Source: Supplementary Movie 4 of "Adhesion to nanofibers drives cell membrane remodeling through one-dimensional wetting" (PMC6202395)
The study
The authors infect human endothelial cells with the bacterium Neisseria meningitidis, which stays outside the cell and carries long thin fibres called type IV pili, and examine how the host cell's plasma membrane changes shape around the bacteria.

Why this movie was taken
It is part of the basic description of membrane protrusions, here in a cell infected with a pre-formed aggregate of wild-type bacteria. The cell is a living HUVEC (human umbilical vein endothelial cell) expressing GFP-F, a farnesylated GFP that labels membrane. Contrast is inverted, so darker means more GFP-F signal. The bacteria carry the near-infrared protein iRFP, which is not shown, so they are not visible. Single panel, one focal plane, oblique illumination, 37 °C. Images were taken at 5 to 6 per second for about 10 s; the printed clock runs from 0 to 9960 ms. Scale bar 5 µm. A black arrow is drawn on the frames; the text does not say what it marks.

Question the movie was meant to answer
How do the host membrane protrusions at a bacterial aggregate behave over about ten seconds?

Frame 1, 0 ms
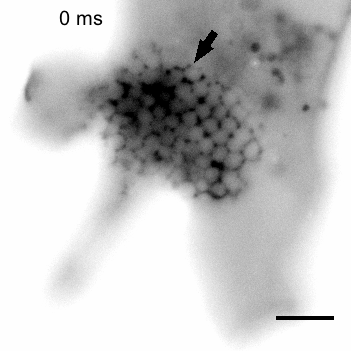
An endothelial cell is wrapping its plasma membrane around an aggregate of meningococci that remain outside it. In other work, type IV pili bind host surface receptors and also hold the bacteria to one another, and the host membrane rises between them as thin protrusions. These are thought to help the colony withstand blood flow. Debate centres on what shapes them: actin pushing from inside, or membrane adhering to and spreading along the pili. Farnesylated GFP reports where membrane lies, not actin or pili, so this movie tests how mobile the protrusions are over seconds rather than what drives them.

The response is already well established at time zero. GFP-F forms a honeycomb about 13 µm across, with pale compartments roughly 1.3 µm wide, close to the size of one coccus, so each is probably a bacterium outlined by host membrane. The strongest signal sits at junctions between compartments and in a few merged patches, where membrane is probably folded, stacked or seen edge-on along upright protrusions. One plane cannot separate protrusions from the walls of cups. Away from the aggregate the membrane signal is smooth apart from scattered spots, probably endosomes or ruffles, and the cell extends a rounded lobe and a slender process, both blurred because they lie out of focus.

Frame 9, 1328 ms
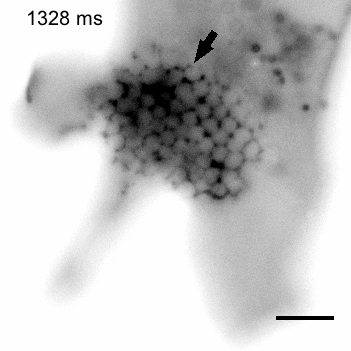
The host membrane holds its mesh around the bacteria while freer parts of the cell surface keep moving. Over 1.3 s, the same compartments keep the same neighbours, and the strongest junctions, including the merged patch near the lower edge, stay in place. Inside the aggregate no protrusion clearly appears, retracts or sweeps between compartments. Neighbouring bacteria and membrane adhesion to pili probably confine these protrusions, though an internal actin scaffold could also steady them. In other work, meningococcal aggregates are fluid-like as pili pull and release, but that movement is not evident here.

The edge is less settled. Just below the drawn arrow, a short membrane strand that curves over a pale, coccus-sized area loses nearly half of its contrast. It may be a protrusion retracting where fewer neighbours confine it, or one tilting out of the focal plane.

The rounded lobe beside the aggregate is supple: its GFP-F-rich rim straightens and shifts inward by roughly 0.1 µm, while a fold about 1.5–2 µm long sharpens along its lower edge. This is probably ruffling or passive undulation bringing membrane edge-on.

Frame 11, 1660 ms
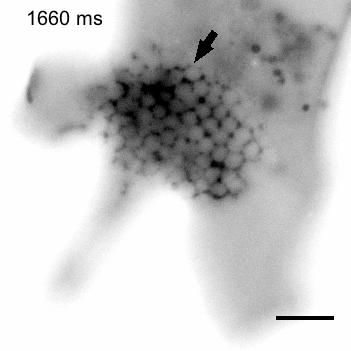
The membrane mesh around the aggregate holds its shape for another third of a second. Compartments keep their neighbours, and the isolated junctions and the merged patch near the lower edge stay put. Farnesylated proteins in other cells diffuse along membrane at roughly 1 µm²/s (PMC7793866), so many marker molecules have probably moved about a micrometre in this time. The steady pattern therefore reflects stable membrane folds whose lipids probably keep exchanging, rather than immobile molecules.

In the densest part of the aggregate the outline of a coccus-sized compartment shows through more clearly, but the GFP-F signal drops by about 5% over the whole cell at the same moment. In a patch this close to saturation, that dip in illumination or detection is enough to uncover the compartment, so it is not evidence that membrane withdrew or moved.

At the edge, by contrast, the short strand below the arrow keeps fading, to about a third of its starting contrast, even though most of the mesh around it is unchanged. The lobe's rim and lower fold persist with only slight changes, consistent with gentle undulation rather than directed advance.

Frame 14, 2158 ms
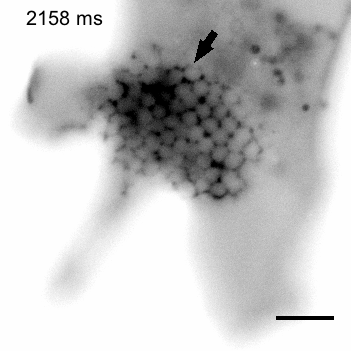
The host membrane keeps its framework around the bacteria while a small protrusion at the edge drops out of view. Over half a second the short strand below the arrow fades almost to background, completing a loss that took about two seconds. It has either retracted or tilted out of the focal plane; one plane cannot say which. Along the same edge, the tip of a thin hooked strand, which began as two faint lobes, has gathered into one compact spot. Protrusions at the margin, with bacteria on fewer sides, are therefore less fixed than those inside.

In the densest patch, the compartment that showed through at 1660 ms fades again, but the GFP-F signal recovers across the whole cell at the same time, so this reports brightness and not membrane filling in.

Elsewhere junctions and compartments keep their positions, so the contacts that shape the mesh have held for over two seconds. The lobe's rim narrows into a cleaner line with hardly any advance, probably because flexible membrane has tilted more nearly edge-on.

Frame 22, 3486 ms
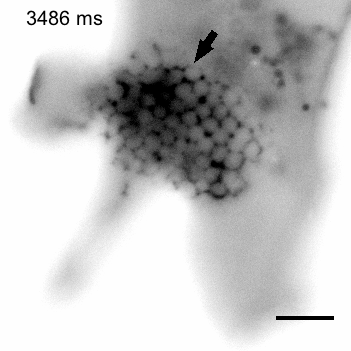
The endothelial cell keeps its membrane mesh locked around the bacteria while its free lobe flexes inward. Over 1.3 s the lobe's GFP-F-rich rim moves about 0.2 µm toward the cell body, by similar amounts along its length, and the lobe's outer margin beside the rim follows, whereas the rounded margin below it stays. The fold on the lobe's lower edge spreads into a diffuse band lying slightly farther inward. Membrane there has probably tilted or left the focal plane, since the rim stays sharp. This continues the inward drift seen earlier and could be local retraction or passive bending of a poorly anchored lobe.

Within the aggregate, compartments keep their neighbours and the thick junctions persist, with no protrusion clearly growing, retracting or sweeping between bacteria. At the edge beside the lobe's base, a membrane spot becomes stronger and shifts by roughly 0.1 µm. Over nearly 3.5 s, membrane held among bacteria is thus steadier than membrane at the edge or on the free lobe. That contrast fits confinement by adhesion to pili or packed bacteria, but an actin scaffold would look the same with a membrane marker alone.

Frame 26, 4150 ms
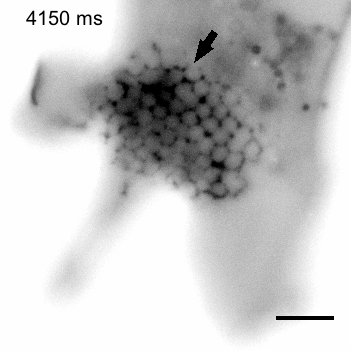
The endothelial cell's free lobe flexes faster while the membrane mesh around the bacteria holds. In two-thirds of a second the lobe's GFP-F-rich rim shifts another 0.1–0.2 µm toward the cell body, about twice its earlier speed, and its lower tip curls inward. The lobe's outer margin beside the rim moves with it, but the blurred margin below the rim stays roughly where it was. That argues against retraction of the whole lobe and favours bending or retraction of its upper part alone. The lower fold regains a sharper line at its end nearest the cell body while the rest stays diffuse, consistent with membrane there turning edge-on again.

Among the bacteria, interior compartments, junctions and the merged patch near the lower edge keep their places for a total of just over 4 s. The host membrane is therefore locally constrained inside the colony, though GFP-F cannot show by what.

In the cell body, two touching spots, probably endosomes, have moved apart, their centres now about 1.1 µm from each other against 0.7 µm at the start, while a third spot approaches the upper one.

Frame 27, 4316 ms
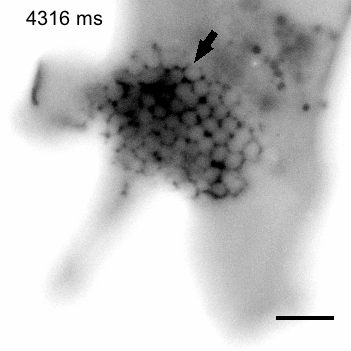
The host membrane shows no clear rearrangement at the bacteria over this 166 ms, one acquisition interval and so close to the fastest change the movie can resolve. Compartments keep their outlines, and the thick junctions between bacteria, including the merged patch near the lower edge, stay compact and in place. A free membrane tubule would probably sway visibly between exposures or blur within one, so these junctions, if they are upright protrusions, are probably held along their sides by bacteria or pili, or stiffened from within by actin.

In the densest patch, a faint compartment becomes harder to distinguish, but the GFP-F signal rises by about 7% over the whole cell at the same moment, so this reports brightness and not membrane moving in.

The free lobe's rim keeps its curled lower tip and moves by a little over 0.05 µm. That is small for one step but matches the pace of the preceding second, so its inward bending continues without a break.

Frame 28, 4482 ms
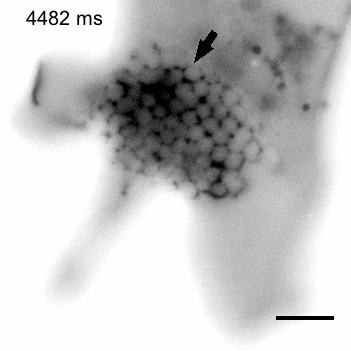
The host membrane keeps its mesh around the bacteria over this single acquisition interval. In the densest patch, coccus-sized compartments become slightly easier to see, all in the same direction, while the GFP-F signal drops by a few per cent over the whole cell. A change shared by patch and bacteria-free cell body is a brightness fluctuation; it does not require membrane to tilt or bacteria to jostle.

The isolated thick junctions and the merged patch near the lower edge stay in place, and no protrusion clearly extends, retracts or sways. The lobe's rim creeps a further 0.03–0.05 µm inward and keeps its curled tip, so its bending continues at much the same pace. Its lower fold blurs a little, as expected if flexible membrane there tilts away from edge-on.

In the cell body, the third spot has now reached the upper of the two endosome-like spots that moved apart, and together they look like one elongated streak. Touching vesicles explain this without a continuous tubule.

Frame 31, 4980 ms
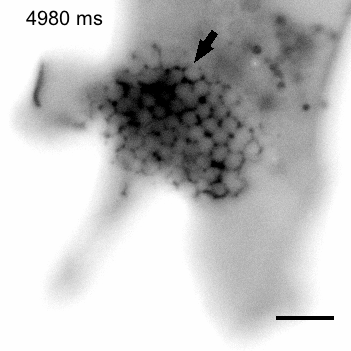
The free lobe keeps bending inward while the host membrane inside the aggregate stays fixed around the bacteria. Over half a second the lobe's GFP-F-rich rim shifts about 0.1 µm toward the cell body along its whole length. Summed since time zero, it has travelled about 0.75 µm, or 0.15 µm/s on average, and it now runs at 0.2–0.3 µm/s. That speed is plausible for a ruffle folding back, as seen in other cells. The lobe's blurred margin below the rim again stays put, so a moving fold or a retracting upper part still fits better than retraction of the whole lobe.

At the aggregate, interior compartments and junctions keep their places after nearly 5 s. The thin, hooked GFP-F strand at the sparser edge, facing the main cell body, holds its shape over this interval. It curves around a pale, coccus-sized area, so it probably lies against a bacterium. Elsewhere on the edge membrane changes slowly: the compact spot beside the pale area below the arrow weakens, while the outer wall of a compartment at the lower corner grows stronger. Either could be membrane moving along a bacterium or changing height.

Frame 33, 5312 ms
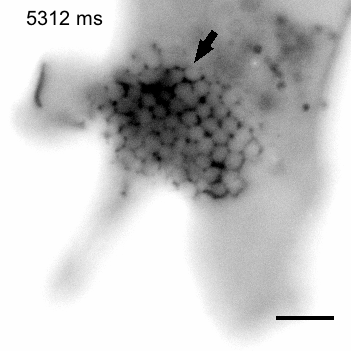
The free lobe bends inward quickly while the host membrane around the bacteria holds its mesh. In a third of a second the lobe's GFP-F-rich rim shifts a further 0.1 µm or so, about 0.3 µm/s, roughly twice its average since time zero. The movement has been gathering pace since about 3.5 s, and the lobe's margin beside the rim moves with it, so the upper part of the lobe is probably folding back or retracting.

In the densest patch, coccus-sized compartments become clearer, mainly in the last sixth of a second. The GFP-F signal falls by about 7% across the whole cell in that same step, so the clearing reports brightness and no change in the membrane. The hooked strand at the sparse edge looks paler for the same reason; judged against its surroundings it keeps its contrast. The thick junctions stay put.

In the cell body, the streak made by two neighbouring endosome-like spots persists unchanged. The cell surface away from the bacteria therefore remains active around a persistent framework at the colony.

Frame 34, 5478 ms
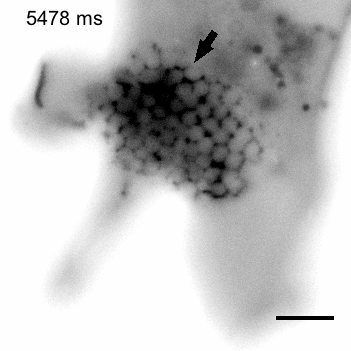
The host membrane keeps its framework around the bacteria, and the striking change in the densest patch is not a movement. The patch again looks solid because the GFP-F signal rises by about 10% over the whole cell within this 166 ms, the largest jump of its kind so far. Once that shared rise is discounted, the pattern of compartments and junctions is the same as before. The hooked strand at the sparse edge looks stronger for the same reason, so neither change shows a protrusion moving.

The isolated thick junctions and the merged patch near the lower edge keep their places, and no protrusion clearly extends, retracts or sways.

The free lobe's rim advances another 0.05 µm, which over a single interval is about 0.3 µm/s, so its inward bending continues at the pace just reached. In the cell body the elongated streak persists, probably closely spaced endosomes.

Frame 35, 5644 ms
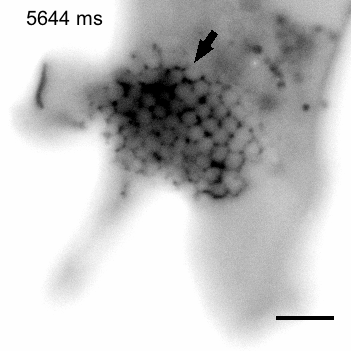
The free lobe goes on bending while the host membrane keeps its framework around the bacteria. The lobe's GFP-F-rich rim shifts inward by just under 0.1 µm in this single interval, among its fastest steps so far, and has now travelled about 1 µm in all. Its curled lower tip moves with it, so the whole rim is carried along together.

In the densest patch, the coccus-sized compartment shows through again as the GFP-F signal falls by about 4% over the whole cell, the same brightness effect as before. Near the lower edge, the crescent of membrane along one bacterium and the adjoining merged patch look as they did in the preceding interval, so no new wrapping is evident within 166 ms. No protrusion clearly extends, retracts or sways.

In the cell body, the streak of neighbouring endosome-like spots keeps its shape.

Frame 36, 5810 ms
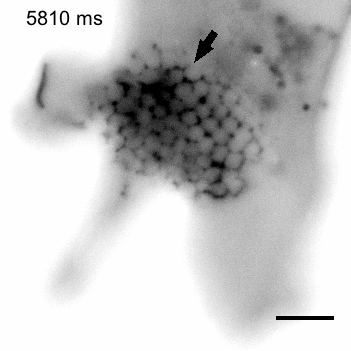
The host membrane keeps the same framework around the bacteria over this 166 ms. The coccus-sized compartment in the densest patch is slightly clearer, and outlines elsewhere, including the hooked strand at the sparse edge, look a little paler, but the GFP-F signal drops by about 4% over the whole cell, which accounts for all of these together. The thick junctions, the crescent near the lower edge and the merged patch stay put, and nothing shows a protrusion extending or retracting.

On the free lobe the rim advances another 0.05 µm, so its bending continues at about 0.3 µm/s, while part of the lower fold sharpens into a thin line, probably as membrane turns edge-on.

In the cell body, the streak and the separate spot below it keep their arrangement, as expected for neighbouring endosomes that move slowly compared with the frame rate.

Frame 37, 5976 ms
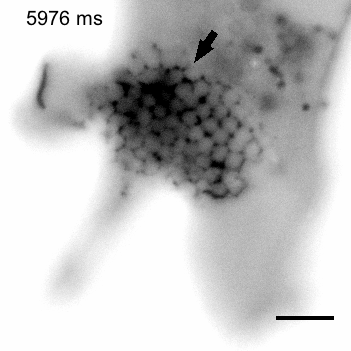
The host membrane still holds its mesh around the bacteria. In the densest patch the coccus-sized compartment is obscured again as the GFP-F signal recovers by about 5% over the whole cell. The patch has now cleared and filled several times, each time in step with the bacteria-free cell body, so these swings come from illumination or detection and say nothing about gain, loss or tilt of membrane. The thick junctions and the merged patch near the lower edge stay put, and no protrusion clearly extends, retracts or sways.

The free lobe's rim shifts inward by about 0.05 µm, keeping up the steady pace it has held for over two seconds, while the thin line in its lower fold blurs into a broader band, probably as membrane tilts away from edge-on.

In the cell body, the upper end of the streak has become its most compact part, probably as the incoming endosome overlaps its neighbour.

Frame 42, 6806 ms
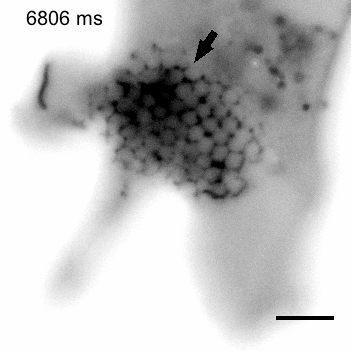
The endothelial cell's free lobe slows its inward bend, while the membrane mesh around the bacteria stays put for a total of nearly 7 s. The lobe's GFP-F-rich rim shifts only about 0.1 µm toward the cell body over 0.8 s, less than half its pace from 3.5 to 6 s, and keeps its curled lower tip. The lobe's outer margin beside the rim has followed the rim inward, but the rounded margin below it has not and if anything bulges slightly outward. The upper part may therefore be folding or retracting while membrane or cytoplasm is displaced into the lower part, although a change in height could also shift that blurred edge.

In the densest patch, the compartment looks more obscured because the GFP-F signal is about 5% higher over the whole cell. The merged patch and interior junctions keep their places, and no protrusion there clearly sways or retracts. At the lower corner of the aggregate, the outer wall of one compartment, faint at the start, now forms a continuous line; new spreading along a bacterium cannot be told from membrane turning edge-on in one plane.

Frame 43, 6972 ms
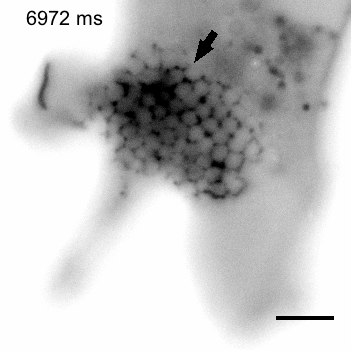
The host membrane keeps the same mesh around the bacteria over this 166 ms, and the one apparent change is not a movement of membrane. In the densest patch, coccus-sized compartments show through a little more clearly, but the GFP-F signal is about 7% weaker over the whole cell as well. A dip in illumination or detection uncovers these compartments first, because the signal there is near saturation.

The thick junctions, the merged patch and the crescent below it stay in place, so the membrane folds at these contacts have now held for about 7 s, with no protrusion clearly extending, retracting or swaying. The free lobe's rim also keeps its position and curled tip: its inward drift, slow since about 6 s, does not measurably advance here.

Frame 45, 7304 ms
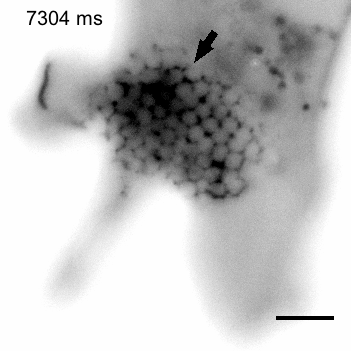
The host membrane keeps its mesh around the bacteria for another third of a second. In the densest patch, coccus-sized compartments show through slightly better at first and are then obscured again, in step with a dip and recovery of the GFP-F signal over the whole cell. Neighbouring compartments change in the same direction, and their outlines match before and after, so nothing here requires membrane to tilt or bacteria to rock.

The isolated thick junctions, the merged patch and the crescent below it keep their places, and no protrusion clearly extends, retracts or sways. Whatever holds these membrane folds thus continues to do so past 7 s. The free lobe's rim moves by only a few hundredths of a micrometre and keeps its curled tip, so the inward bending that was brisk from 3.5 to 6 s has now almost stopped.

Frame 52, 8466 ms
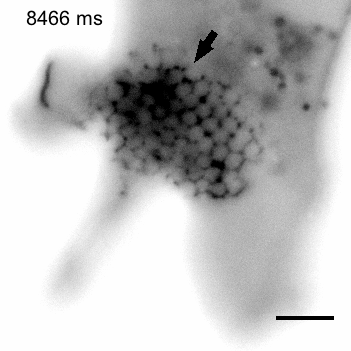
The endothelial cell's free lobe resumes a slow inward bend, while the membrane mesh at the bacteria keeps its framework past 8 s. Over 1.2 s the lobe's GFP-F-rich rim drifts about 0.1–0.2 µm toward the cell body, well below its peak pace, and its curled lower tip rises by a similar amount. The lobe's margin beside the rim follows, but the blurred margin below does not. The diffuse fold below it thins, and a faint line now runs from the fold toward the rim's tip. Rim and fold are therefore probably parts of one bending membrane sheet, seen where it passes edge-on through the focal plane.

Among the bacteria, interior compartments keep their neighbours, and the isolated junctions and merged patch stay put. At the sparse edge, small protrusions are more mobile: an isolated membrane spot broadens and edges outward by about 0.1 µm, and a faint side branch shows near the tip of the hooked strand. Bacteria rocking at the margin or loosely held protrusions could explain this.

In the cell body, the upper spot of the endosome row becomes rounder and more compact, probably as it overlaps its neighbour.

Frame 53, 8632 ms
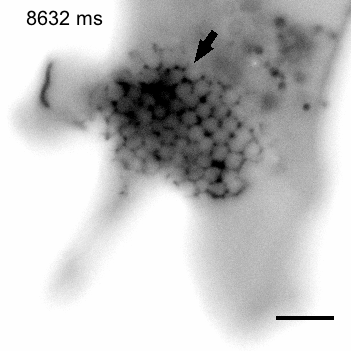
The host membrane keeps its mesh around the bacteria over this single acquisition interval. In and around the densest patch, several coccus-sized compartments show through more clearly, and outlines along the aggregate's lower margin and a spot at the base of the slender process look paler. The GFP-F signal falls by about 3% over the whole cell in this step, which accounts for both: losing signal uncovers compartments where it was near saturation and weakens outlines where it was faint. No shift in focus or rocking of bacteria is needed.

The isolated junctions, merged patch and crescent keep their places, and no protrusion clearly extends, retracts or sways.

The free lobe's rim also holds its position and curled tip, moving by at most about 0.05 µm. The faint line between rim and fold blurs into a broad band, so its support for one continuous sheet remains tentative.

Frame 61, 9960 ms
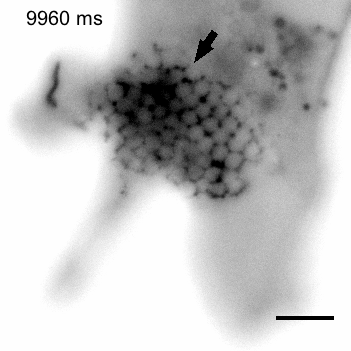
The endothelial cell's free lobe makes its largest inward bend yet, while the membrane mesh at the bacteria keeps its framework to the end. Over 1.3 s the lobe's GFP-F-rich rim moves about 0.7 µm toward the cell body, roughly 0.5 µm/s. It starts slowly, then advances steadily, and its lower part kinks more sharply. The blurred margin below stays put, but the margin beside the rim's upper part moves inward with it, as it has throughout. Local folding together with retraction of that upper part fits best.

Among the bacteria, interior compartments keep their neighbours, and the thick junctions and merged patch hold. The edge is livelier: the isolated membrane spot at the sparse edge swings outward and then back by 0.2–0.3 µm within about a second, so it is a protrusion, or a bacterium with its membrane, that is only loosely held.

Over ten seconds, then, host protrusions inside this aggregate persist in place, while some at its periphery sway, fade or change shape. Contact with bacteria or pili on all sides could hold the inner ones, but GFP-F cannot exclude actin support.

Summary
Host membrane rises between and around meningococci that stay outside the cell. In other work, type IV pili bind the host surface and hold the bacteria together. At 0 ms, GFP-F already outlines coccus-sized compartments in a honeycomb, so this movie shows an established response and not its onset. Inside the aggregate, compartments kept their neighbours to 9960 ms, and junctions that could be followed typically shifted by about 0.1 µm or less. Outlines in the densest patch cleared and refilled repeatedly, but in step with the signal of the whole cell, so this was brightness and not membrane movement.

The edge changed more. A short strand beside the arrow faded out by about 2.2 s, and a spot next to it lost about half its contrast over the movie. An isolated spot at the sparse edge swung by 0.2–0.3 µm between about 8.6 and 10 s, a hooked strand changed shape, and the outer wall of one compartment at the lower corner slowly grew stronger.

The nearby free lobe moved most. Its rim went about 2 µm toward the cell body: roughly 0.1 µm/s until 3.5 s, 0.3 µm/s to 6 s, 0.1 µm/s to 8.6 s, then 0.5 µm/s. The margin beside the rim followed while the lower margin did not, so partial retraction accompanies folding.

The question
Over ten seconds, the host protrusions inside the aggregate barely move, whereas some at its periphery sway, fade or change shape. Being enclosed by bacteria on all sides may be what steadies the inner ones. In another movie of this study, with only three bacteria, membrane spots rearranged within seconds, which fits that idea.

The movie answers the question well for sideways movement. One focal plane cannot show growth in height, separate protrusions from cup walls, or tell retraction from tilting out of focus. It does not show whether pilus adhesion, packed bacteria or actin holds the membrane, because GFP-F marks only membrane. In companion movies, protrusions at a few bacteria still shifted under cytochalasin D, and no LifeAct build-up was visible, so their movement probably does not need actin polymerization. Mature endothelial protrusions do contain branched actin (PMC13458072), while cohesion of attached colonies survived cytochalasin D (PMC2642725).

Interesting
First, GFP-F is often strongest where several compartments meet. Protrusions may preferentially fill the gaps between bacteria, or these may simply be places where walls overlap. I am moderately sure of the pattern and unsure of its cause. Three-dimensional super-resolution or electron microscopy, with pili and bacteria labelled, could separate these.

Second, the lobe's rim moves inward in two fast phases, its lower end kinks by 9960 ms, and the rounded part below stays or bulges slightly. This could be actin-driven ruffling with partial retraction, or passive folding. The movement is certain, but its cause and any link to infection are not. Imaging actin with GFP-F in three dimensions, with actin inhibitors and uninfected cells, would test this.

Third, two touching spots in the cell body moved apart, from 0.7 to about 1.1 µm between centres by 4150 ms, while a third travelled more than 1 µm over the movie, reaching the upper one by about 4.5 s. These are probably endosomes in transport. Confidence in the movement is high and in their identity moderate; no division or fusion is shown. Fast volumetric imaging with endosome markers would tell.

